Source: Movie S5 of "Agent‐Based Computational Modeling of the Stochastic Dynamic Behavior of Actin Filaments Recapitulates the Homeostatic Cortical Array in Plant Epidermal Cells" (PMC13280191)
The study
The authors build an agent-based computer model of individual actin filaments in the cortex (the layer just under the plasma membrane) of plant epidermal cells, and compare it with live imaging of real cells. The original time-lapse data come from an earlier study by the same group (Xu et al. 2024).

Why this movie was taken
It is one of six short live-cell clips illustrating the behaviour of single cortical filaments. It shows part of an epidermal cell in a dark-grown Arabidopsis hypocotyl (seedling stem) expressing GFP-fABD2, which labels actin filaments; shown in greyscale, brighter means more label. The cortex contains both single filaments and bundles of filaments, told apart partly by brightness. No treatment or mutation is stated for this clip. Variable-angle epifluorescence microscopy, single panel, one frame per second; the printed clock runs from 30 s to 55 s. Scale bar 2 µm.

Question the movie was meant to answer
How do the length and the end position of an individual actin filament change over time, if at all?

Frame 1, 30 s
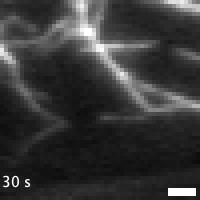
The cortex of this hypocotyl epidermal cell holds a sparse actin array that the cell keeps remodelling, which in other work supports vesicle traffic and cell expansion. GFP-fABD2 binds along the sides of filaments, so its brightness roughly reports how many filaments lie together, but it does not distinguish barbed from pointed ends. In earlier studies of these cells, single filaments elongated at one to two micrometres per second, from new nucleation sites, the sides of older filaments or pre-existing ends, then were mostly dismantled by severing rather than by slow loss from their ends. Capping protein, profilin-bound monomers, formins and ADF/cofilin set that balance. The clip asks whether one filament's end advances, retreats or holds still.

At this moment the array combines thick and thin elements. A bright bundle runs obliquely through the cell cortex and splays into thinner strands, while fainter, probably single filaments lie beside it. Two of these, each about 4 µm long, have an apparent free end: one leaves the bundle's bright junction, the other lies below its splayed strands. Another dim strand is sharply bent, or is two filaments meeting. A single frame cannot show which ends are growing, and an apparent end could also be a filament dipping out of the illuminated layer.

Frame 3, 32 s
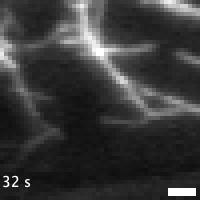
Neither free end shows clear growth or loss over these two seconds. The filament leaving the bundle's junction and the dimmer one below the splayed strands keep nearly the same length, with their tips within about one pixel (0.3 µm) of where they were once a small shared shift of the array is discounted. At the elongation rates known from these cells, a growing end should have advanced 2 to 4 µm, so rapid assembly at these tips is unlikely. They may be capped, or pointed ends, but the label cannot say which. The dim filament's other end now appears to meet a splayed strand, so it may be anchored there.

The sharply bent strand does move: its corner draws back by roughly half a micrometre and its upper arm fades nearby. Myosin pulling, cytoplasmic flow or relaxation of bending could do this; no break is clear. Strands beside the junction also rearrange, probably by lateral movement.

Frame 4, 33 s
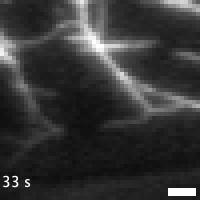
The dim filament below the splayed strands pivots rather than growing or shortening. After discounting the roughly one-pixel shift shared by the array, its free end swings about 0.6 µm away from the bundle, while the other end stays at the strand it meets and its length remains close to 4 µm. This strengthens the idea of an anchor there, perhaps a crosslinker or a branch from the older filament's side. Thermal bending, cytoplasmic flow or myosin could swing the loose end, and these frames cannot separate them.

The tip of the filament leaving the junction changes by no more than about a pixel, so both tracked ends still show no rapid assembly.

The bent strand's corner does not draw back further. Its lower arm now seems to reach about 1 µm farther and may be two strands. That would fit elongation at one to two micrometres per second, but a faint filament entering the illuminated layer would look the same, so later frames must decide.

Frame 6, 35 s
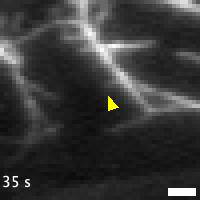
The array is still rearranging by movement more than by visible assembly at its free ends. The dim filament below the splayed strands tilts farther from the bundle over these two seconds, with its loose end shifting by only about a pixel while its base stays at the strand it meets. Its length is unchanged within measurement error, which supports the anchored-pivot reading. The filament leaving the bundle's junction also ends within about a pixel of where it did.

The bent strand now looks more like two or more overlapping filaments. A steeper strand has become distinct inside the corner and meets the lower arm, leaving a short stub at the old corner. The lower arm does not keep lengthening and its far part stays faint, so the elongation suggested at 33 s is not supported.

The authors' arrowhead now points to a spot beside the bundle's flank. I cannot resolve a separate filament or end there, only diffuse label, so any nucleation or branching would have to show itself later.

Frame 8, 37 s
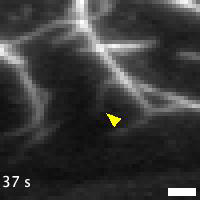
A new filament is probably growing out from the flank of the bundle, at the site the arrowhead marked at 35 s, where I could resolve only diffuse label. At 36 s a faint nub shorter than 1 µm stands on the flank; by 37 s a very faint strand bends away into the empty cortex and reaches nearly 2 µm. The tip therefore advances roughly 1 µm in that second, and the authors' arrowhead moves about 1.3 µm over two seconds, so it appears to be following the tip. That fits barbed-end assembly at the lower end of the rates known here, perhaps formin-driven from profilin-actin. Side nucleation and regrowth from an existing end remain possible, as does a filament peeling off or entering the illuminated layer.

The dim pivoting filament stays attached and keeps about nine tenths of its brightness near its base while it tilts farther. Its loose end now lies partly under the arrowhead, so its length cannot be judged.

Across the gap, a side strand folds against its neighbour, probably by lateral zippering. The filament leaving the junction still has a static tip.

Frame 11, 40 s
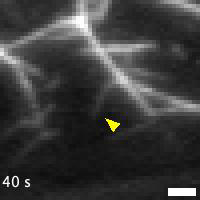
The new filament beside the bundle has nearly stopped lengthening. It straightens from a kinked strand into a slanting one still rooted at the bundle's flank and is a little over 2 µm long. Its tip gains only about 0.5 µm, mostly between 37 and 38 s, and the arrowhead advances about 0.4 µm by 39 s, then holds. Barbed-end growth at the usual rate would have added 3 to 6 µm, so assembly has probably slowed and then paused, through capping or a stalled formin, unless the tip lies out of focus. The straightening could be relaxing bending stress or cytoplasmic flow.

On the bundle's opposite flank, faint strands become visible, reaching roughly 3 µm by 40 s; they may be new filaments or ones peeling away.

Elsewhere the array thins. The lower half of the bent strand loses brightness and appears gapped and branching, and a short filament across the bundle is replaced within a second by a compact spot that then fades. Severing fits both, but so does movement out of the illuminated layer. The dim pivoting filament remains attached, though it fades to about two thirds of its earlier brightness; its loose end is still hidden by the arrowhead.

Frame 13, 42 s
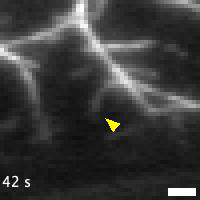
The new filament remains paused at about 2 µm: its tip gains no measurable length and the arrowhead does not advance. Its shaft stays slanted at 41 s, then by 42 s leaves the bundle sideways and bends sharply away. A fixed base with a flexing shaft suggests that cytoplasmic flow, myosin pulling or thermal bending is reshaping the filament while its end is inactive, probably capped or stalled. The filament leaving the junction also keeps a static tip.

Across the gap, the bent strand that looked broken at 40 s is continuous at 41 s and stays so. This weakens my severing reading; pieces returning to focus explain such fast recovery better, though annealing or an overlapping filament is possible. A short piece beside that strand disappears as a similar one appears about 1.8 µm nearer the bundle, perhaps a drifting fragment. Just below the junction, two parallel strands resolve into one by 42 s, suggesting lateral zippering, unless one left the illuminated layer.

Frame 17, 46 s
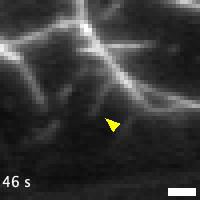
The new filament stays paused: its tip is still about 2 µm from the bundle and the arrowhead has not moved since 39 s. Its shaft straightens again by 45 s without gaining or losing length, so flexing continues while the end is inactive. A pause this long fits a stably capped end better than a brief formin stall, though no capping factor is labelled.

Across the gap, the bent strand has probably been severed. At 43 s its far part curls into a brighter, curved piece, and from 44 s a gap separates the two and persists through 46 s while the piece changes shape and angle. The attached part straightens and ends roughly 2 µm short of its former reach, as if bending stress had been released. This revives the severing reading that I weakened at 42 s. A side stub on this strand also disappears as a compact piece appears nearby at 44 s; if the next pieces are the same fragment, it moves about 2 µm in one second, consistent with drift in cytoplasmic flow.

Below the splayed strands, the dim pivoting filament fades progressively until little more than its base is left by 46 s. Disassembly or tilting out of the illuminated layer could explain this.

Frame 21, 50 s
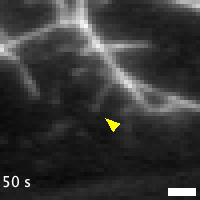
The new filament keeps its length, so its end has now been inactive for about 11 s. The filament still reaches about 2 µm from the bundle's flank and the arrowhead does not advance; its shaft dims at 48 s, then returns with the same reach, more like tilting than disassembly. This long arrest favours a capped end, although balanced gain and loss too small to resolve would look the same. The filament leaving the junction behaves differently: its tip, steady until about 45 s, draws back by roughly 0.2 µm. This is close to the limit of measurement, but it could be the start of slow loss from that end.

Across the gap, the attached strand shortens by roughly 0.7 µm, mostly between 47 and 48 s, then stays put. Such a step fits loss of an end fragment by severing better than steady depolymerisation. The detached pieces turn, then become compact spots and faint patches by 50 s, consistent with tumbling and perhaps further severing, or with loss of focus.

Above the junction, a faint strand brightens and draws about 0.9 µm closer to the bundle between 48 and 50 s, possibly the start of zippering.

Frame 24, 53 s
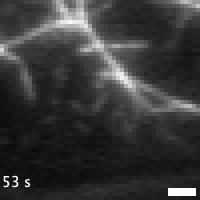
The new filament is probably breaking while its end is still inactive. At 51 s it is a continuous strand about 2 µm long. It dims near its base at 52 s, and by 53 s its inner shaft is about half as bright as the outer 1.3 µm, a deeper local loss than at any time during the pause. The outer tip stays within about a pixel of its position, so the change begins along the shaft rather than as shrinkage from that end. ADF/cofilin severing could do this, but it is not labelled, and the inner shaft is not yet fully dark, so tilting out of focus remains possible. A brighter stub of about 1 µm now leaves the flank slightly further up the bundle. It could be the displaced base, a new filament, or part of one kinked filament whose middle is out of focus. The authors' arrowhead has gone, so they stop tracking the end here.

The filament leaving the junction dims and its tip draws back by about another 0.2 µm, continuing a slow retreat that fits gradual loss from the end, or tilting. Across the gap, the attached strand only pivots slightly, while short pieces reorient from second to second and fade, consistent with drifting fragments.

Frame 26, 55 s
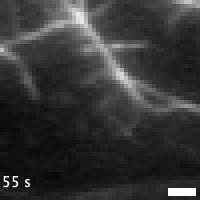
The broken filament does not rejoin or regrow at its old position. By 54 s its inner shaft is lost, leaving a clear gap at the flank, while the outer piece dims to roughly half and persists as a blurred patch slightly closer to the bundle at 55 s. A gap that lasts two seconds strengthens the severing reading. Loss of focus is still possible, because diffuse label and faint strands also appear below the splayed strands and the splayed strands themselves dim at 55 s. The stub higher on the bundle's flank is followed by a fainter, slanted strand reaching about 2 µm. Elongation near 1 µm/s could explain this, but a dim separate piece near the stub's tip at 54 s makes a fragment or a refocused filament plausible too.

At the junction, two strands draw together between 53 and 55 s into one narrow, bright apex, suggesting zippering by crosslinkers. The filament leaving the bundle has now retreated by about 0.5 µm since 45 s while losing brightness, which fits slow end depolymerisation or tilting. The attached strand across the gap keeps its length while nearby fragments fade.

Overall, the tracked end probably grew briefly, stayed inactive for about 14 s, and then the filament appeared to break along its shaft. Capping followed by severing fits best, but neither protein was observed.

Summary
Cortical actin in this hypocotyl epidermal cell combines persistent bundles with short-lived single filaments. In other work on these cells, single filaments grow at about 1.7 µm/s and are dismantled mainly by severing, and re-growth after a break is rare, which suggests strong barbed-end capping [PMC3426786]. Here the main bundle persists from 30 to 55 s while the thin filaments around it turn over. A faint filament emerges on the bundle's flank at about 36 s and is clear by 37 s. The arrowhead following its apparent tip advances about 1.3 µm from 35 to 37 s and 0.4 µm more by 39 s. Its end then stays inactive at about 2 µm while the shaft flexes. From 52 s the inner shaft dims, and by 54 s a gap separates the flank from a fading outer piece, so the filament probably breaks. Across the gap, a bent strand appears to lose its far part by 44 s and shortens in a step at 47–48 s. A dim pivoting filament below the splayed strands fades away between about 42 and 46 s. The filament leaving the junction holds its tip until about 45 s, then retreats slowly. Strands near the junction draw together at 53–55 s, suggesting zippering. Severing, capping and crosslinking proteins are unlabelled, so their roles are inferred.

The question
The movie answers partly. The tracked filament probably lengthens briefly (35–39 s, averaging about 0.5 µm/s and fastest, near 1 µm/s, between 36 and 37 s), then holds its length and end position within about a pixel (0.3 µm) until 52–53 s. The 40 and 50 s frames show this inactive phase best: despite changes in shaft shape and brightness, the filament still reaches about 2 µm from the bundle. It is then lost through an apparent shaft break (52–54 s), not visible shrinkage from its end. The pause is the clearest result. Growth is less certain because the filament is very faint and could have entered the illuminated layer. Neither end identity nor capping can be determined.

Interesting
1. The filament leaving the junction changes behaviour. Its tip is static from 30 to about 45 s, then retreats about 0.5 µm by 55 s, roughly 0.05 µm/s, and each step is too small to see between neighbouring frames. This could be slow end depolymerisation after a long pause. Confidence is moderate for the retreat and low for the cause, since the filament also loses about half its brightness, so tilting could contribute. Subpixel tracking against bleached fiducial marks on the filament would test it.

2. The strand across the gap loses its far part near its former sharp bend. Strain may promote severing there. Confidence is moderate for the loss and low for the cause. Curvature could be compared with break sites in wild type, ADF/cofilin mutants and myosin mutants.

3. Thin strands appear repeatedly on one stretch of bundle flank (36–37, 53 and 55 s). It could be a nucleation hotspot, or a place where filaments peel off. Confidence is low. Two-colour imaging with labelled Arp2/3 or formin, with and without CK-666 or SMIFH2, could distinguish these.

